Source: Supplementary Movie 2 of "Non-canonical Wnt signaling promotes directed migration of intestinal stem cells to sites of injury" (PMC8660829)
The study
The authors damage the adult fly intestine, by feeding harmful bacteria or with a laser, and film the intestinal stem cells (ISCs) in live whole intestines kept outside the body.

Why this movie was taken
It is the infected condition of the basic description of ISC behaviour; a separate movie shows a fly fed only sucrose. This female fly was fed Ecc15, a bacterium that damages enterocytes, for 16 h before the intestine was dissected and imaged (posterior midgut, spinning disk confocal). ISCs express a cytoplasmic fluorescent protein (green; called GFP in the movie legend, eYFP in the text) and nuclear mCherry-NLS (red; yellow to orange where it overlaps green). Coloured dots and lines are added tracks, one colour per tracked cell, measured from the centre of the nucleus. Single panel, 63 x 63 µm (about 0.27 µm per pixel), one frame every 10 min, 17 frames, printed clock 00:00:00 to 02:40:00 (hours:minutes:seconds). No scale bar.

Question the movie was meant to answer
What do the shapes and positions of ISCs do over time in an infected intestine?

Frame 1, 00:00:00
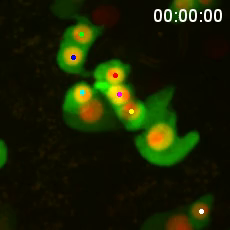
The posterior midgut is a single-layered epithelium of large absorptive enterocytes and scattered enteroendocrine cells, with small ISCs lying basally between them and the basement membrane. The unlabelled enterocytes occupy most of the dark space here. In the normal gut, ISCs divide slowly, renewing themselves and producing enteroblasts, which grow and endoreplicate into enterocytes, or enteroendocrine precursors. When Ecc15 damages enterocytes, stress and cytokine signals are known to drive ISC division. Cytoplasmic GFP outlines each cell and mCherry-NLS marks its nucleus, so the movie can ask whether ISCs also change shape and leave their place.

After 16 h of infection, the labelled cells are crowded: seven are tracked, including a touching pair, a row of three, and one beside a dimmer neighbour. This fits recent division, though gathering by movement would look similar. The tracked nuclei are about 5 µm across. Some untracked cells have larger nuclei, about 7 µm, and two of these have dim GFP; they are probably differentiating daughters that inherited the reporter. Outlines are uneven: the pair has pointed corners and a thin process toward the row, while a large-nucleus cell extends broad, blunt lobes. These could be protrusions or cells moulded between enterocytes; only time will tell.

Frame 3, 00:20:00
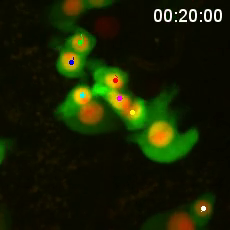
The stem cells are remodelling their edges while their nuclei mostly ride along with the tissue. The change with most consequence may be in the gap between the pair and the row: where only a thin process crossed at the start, a faint GFP-filled lobe has appeared by 20 min beside the row's upper cell, which may be starting to protrude toward the pair. The ISC beside the dim neighbour draws its rounded flank out into a tapered process about 2 µm long, pointing away from the row. The upper cell of the pair loses its pointed corner, and a faint fringe appears on its opposite side. The large-nucleus cell's upper lobe becomes ragged and a thin spike grows at its other end, so shape change is not limited to tracked cells. Speed and form suggest actin-driven protrusions, though actin is unlabelled and a small focus shift could expose basal processes in several cells at once.

Nuclear displacement is not yet evidence of migration. The pair and the nearby dim, mCherry-only nucleus shift the same way by about 1–3 µm, while cells at the other end shift slightly toward them, as if the gut wall were compressing. No tracked cell divides.

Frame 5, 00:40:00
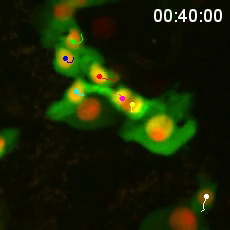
One tracked ISC now appears to migrate rather than ride with the tissue. The upper cell of the row of three moves its nucleus about 4.5 µm toward the pair in 20 min, whereas the nearby pair and the ISC beside the dim neighbour shift about 2 µm and its former row-mate moves slightly the opposite way. The gap between these two row nuclei widens from about 5 to 8–9 µm, so the row breaks up. A broad GFP-filled lobe expands ahead of the moving nucleus, which elongates as a narrow tail remains behind. This resembles protrusion-led migration, probably with actin pushing the front and myosin helping to bring the nucleus forward, though the lobe could partly belong to the pair. On the far side of the pair, the faint fringe spreads into a broader, dim sheet, while the pair's nuclei have barely begun to follow.

The middle row cell's bright process stretches into a thin arch reaching the ISC beside the dim neighbour; its function is unknown. That ISC's tapered process grows into a blunt lobe, supporting genuine protrusion. The isolated ISC moves about 3.4 µm, roughly twice the shift of its large-nucleus neighbour and of the background tissue, so it probably takes a small step of its own. No tracked cell divides.

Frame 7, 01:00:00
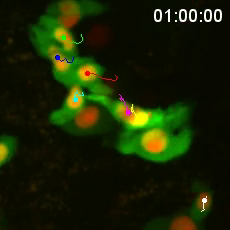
The ISC that left the row keeps migrating, now against the drift of the tissue. Its nucleus moves about 3 µm toward the pair while the large-nucleus cell and the background tissue shift 2–4 µm in a roughly perpendicular direction. Its nucleus, elongated at 40 min, rounds up inside the broad front, and a faint tail trails behind. This supports the lobe being its own leading edge, with the nucleus pulled or squeezed forward afterward.

The pair now migrates too, and just as fast. The dim sheet beyond it enlarges, with a ragged edge, and after drift is removed the upper cell's nucleus gains nearly 4 µm toward it and its partner's nearly 3 µm, so again protrusion came before nuclear movement. The partner's nucleus looks bilobed, from squeezing or an overlapping nucleus; division is not evident.

The gap between the former row-mates reaches about 15 µm, partly because the middle row cell's tracked nucleus moves the other way by nearly 3 µm beyond drift. The lower row nucleus brightens as the middle one dims, so the two overlap and that step is less certain. The arch thins but persists, like a tether under tension. The ISC beside the dim neighbour moves only with the tissue. The isolated ISC shifts back only with the general drift and keeps the ground it gained.

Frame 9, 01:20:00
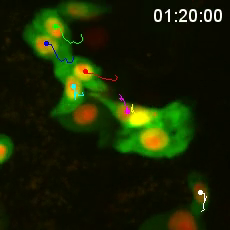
The pair of ISCs keeps migrating together. Its two nuclei advance about 4–5 µm, while tissue landmarks such as the dim mCherry-only nucleus and the large-nucleus cell shift only about 1 µm, so drift cannot explain it. The partner's bilobed nucleus becomes a single rounded one further forward by 01:10, leaving GFP-filled cytoplasm behind. That favours a nucleus squeezed through a tight space over division or overlap, probably by rear actomyosin contraction. The former row cell, by contrast, nearly stalls.

The ISC beside the dim neighbour also moves, its nucleus advancing about 3 µm toward the stalled cell as its blunt lobe narrows into a tail. The process I described growing earlier therefore did not lead this movement: protruding does not commit a cell to a direction. The isolated ISC moves about 2 µm away from its large-nucleus neighbour, behind a faint process, so it takes a second small step.

The arch thins and fades at its tip, perhaps retracting. The large-nucleus cell's lobes spread into a ruffled sheet, but its nucleus stays put.

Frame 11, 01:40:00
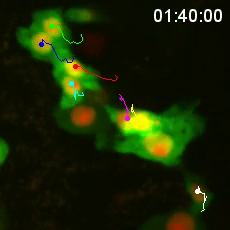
The former row cell resumes migrating, so its stall was a pause. Its nucleus advances about 3 µm toward the pair while nearby tissue drifts 1–2 µm the other way, and a GFP-filled tail trails it. The pair ahead slows to little more than 1 µm beyond drift but extends a new blunt lobe. ISCs therefore seem to alternate between protruding and moving the nucleus.

The ISC beside the dim neighbour pulls in its tail by about 3 µm after its nucleus moved, consistent with rear contraction completing a migration step. The arch disappears between 01:30 and 01:40, leaving a short stump and no visible contact; retraction is likely, though a focus shift could hide so thin a process.

The large-nucleus cell's rounded sheet becomes spiky. Its nucleus shifts about 1.5 µm, but not clearly toward the sheet, so vigorous edge remodelling still gives little directed movement. The isolated ISC gains about 1 µm, and its process now nearly reaches the large-nucleus cell. No tracked cell visibly divides.

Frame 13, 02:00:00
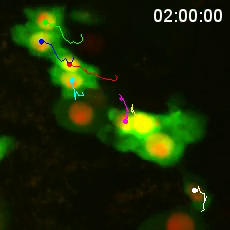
The ISCs keep moving, but more slowly and out of step. The pair no longer advances as a unit: the upper cell's nucleus gains about 1.5 µm on the drifting tissue and its edge sharpens into corners, while its partner's nucleus stays nearly put as its blunt lobe reaches slightly further. The former row cell creeps about 1 µm closer to the pair. Its nucleus lies only 4–5 µm from that of the ISC beside the dim neighbour, so the two are touching. The latter shortens its tail by another 2–3 µm, again fitting rear contraction after forward movement. ISCs probably cycle through protrusion and contraction individually, even when in contact.

The stump left by the arch becomes a blunt lobe, so that row cell is still remodelling its edge rather than simply withdrawing; its nucleus also gains about 1.5 µm on the tissue, away from its former row-mate. The large-nucleus cell rounds off its spikes and buds a faint lobe, yet its nucleus moves no more than about 1 µm, so its shape changes far more than its place. The isolated ISC hardly moves, and no tracked cell divides.

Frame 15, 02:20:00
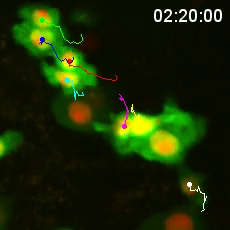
The isolated ISC now makes a directed step: its nucleus moves about 2 µm toward the large-nucleus cell in the cluster while the dim large-nucleus neighbour behind it barely shifts. Its process already nearly reached that cell, so this fits a process-led advance and strengthens the case for migration, though contact is not proof of guidance.

The ISC beside the dim neighbour reverses its earlier pattern. A tapered GFP-filled process emerges by 02:10 on its outer flank, then its elongated nucleus follows, gaining 1–1.5 µm on the tissue. Here protrusion comes before nuclear movement, probably pulled by new adhesion. The former row cell largely pauses.

At the cluster edge, the faint blunt lobe narrows into a bright thin process touching the dim cell, as the arch's stump shrinks; the owner is unclear. The large-nucleus cell's faint bud becomes a pointed protrusion and its nucleus shifts about 1 µm toward the sheet, too little on its own to call migration. No tracked cell divides.

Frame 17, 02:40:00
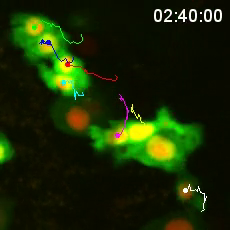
The middle row cell now makes its clearest step. Its thin process beside the dim cell broadens by 02:30 into a ragged, branched front, and its nucleus follows, gaining about 2 µm on the drifting tissue and separating from the bright row nucleus. This makes it the likely owner of that process and again fits protrusion first, nucleus second.

The pair's nuclei swing around each other: the upper one shifts outward while its partner moves about 2 µm back toward the former row cell, mostly after 02:30, yet they stay 5–6 µm apart. Touching ISCs can therefore move in opposite directions and reverse without separating. Near the former row cell, a trailing GFP corner rounds up, probably by rear contraction. The large-nucleus cell reshapes its sheet into sharper points, but its nucleus and the isolated ISC move little, at most about 1 µm beyond drift.

Across 160 min, ISCs protrude, retract and relocate intermittently, with no visible tracked division. Attributing this motility to infection requires the sucrose comparison.

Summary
ISCs lie basally beneath enterocytes and replace those lost to damage. After 16 h of Ecc15, these ISCs also change shape and relocate. At the start, the tracked cells include a pair and a row of three. A faint lobe appears beside the row's upper cell at 00:20; by 00:40 the row has broken and this cell follows the lobe, now broad and probably actin-driven. Its nucleus ends about 24 µm from its row-mate's, up from 5 µm. The pair spreads a thin sheet by 00:40–00:50 and advances into it mainly between 00:40 and 01:20. After 02:20 its nuclei swing around each other but stay about 6 µm apart. Other ISCs extend processes, pull in tails, pause and reverse. The middle row cell moves behind a ragged front by 02:40. The isolated ISC takes small steps: it closes from about 23 to 13 µm from the large-nucleus cell while its dim neighbour barely moves. With whole-sample drift removed, tracked nuclei end roughly 6–13 µm from where they began. The tissue also deforms unevenly, so these distances are approximate. No tracked division is visible.

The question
In this infected gut, ISCs repeatedly extend and withdraw protrusions, and several migrate by intermittent steps. The movie answers the descriptive question clearly for the upper row cell, the pair and the isolated ISC, whose positions change relative to nearby cells (compare 00:00, 00:40, 01:20 and 02:40). Shape change is clearest in the arch (00:40 to 01:20) and the branched front (02:40). It answers only partly for the two remaining row cells, because their nuclei overlap and a track swap is possible. In the companion movie of a sucrose-fed gut, four tracked nuclei end only about 0.4–3 µm from their starts after 150 min, and the cells reshape little. The contrast fits infection causing the motility, but it is one gut of each kind, with sparser cells in the control. Nor can this movie show whether cells head toward damage, which is unlabelled.

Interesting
First, ISCs exchange neighbours. The former row cell ends about 5 µm from the ISC beside the dim neighbour, having started 10 µm away. Clusters may therefore not mark sister cells. I am confident of the rearrangement, not of its effect on lineage; multicolour clones filmed live would test it.

Second, the large-nucleus cell constantly reshapes lobes and spikes while its nucleus ends only 2–3 µm from its start. It could be an enteroblast: activated enteroblasts are reported to grow actin-rich basal protrusions and occasionally migrate before integrating among enterocytes (PMC9545526). However, enteroblasts in the companion infected-gut movie mostly keep their outlines. The shape change is clear, its identity unproven; a Notch reporter such as Su(H)GBE would help.

Third, protrusion and nuclear movement are only loosely coupled. The upper row cell and the pair followed their protrusions, but one ISC moved away from its process by 01:20, then followed a new one by 02:20, and a partner's nucleus appeared bilobed at 01:00. Cells may probe several paths and squeeze through gaps. I am moderately sure, since focus can hide processes; faster three-dimensional imaging with actin, myosin and nuclear-envelope markers, plus Rac or myosin inhibition, would test it.

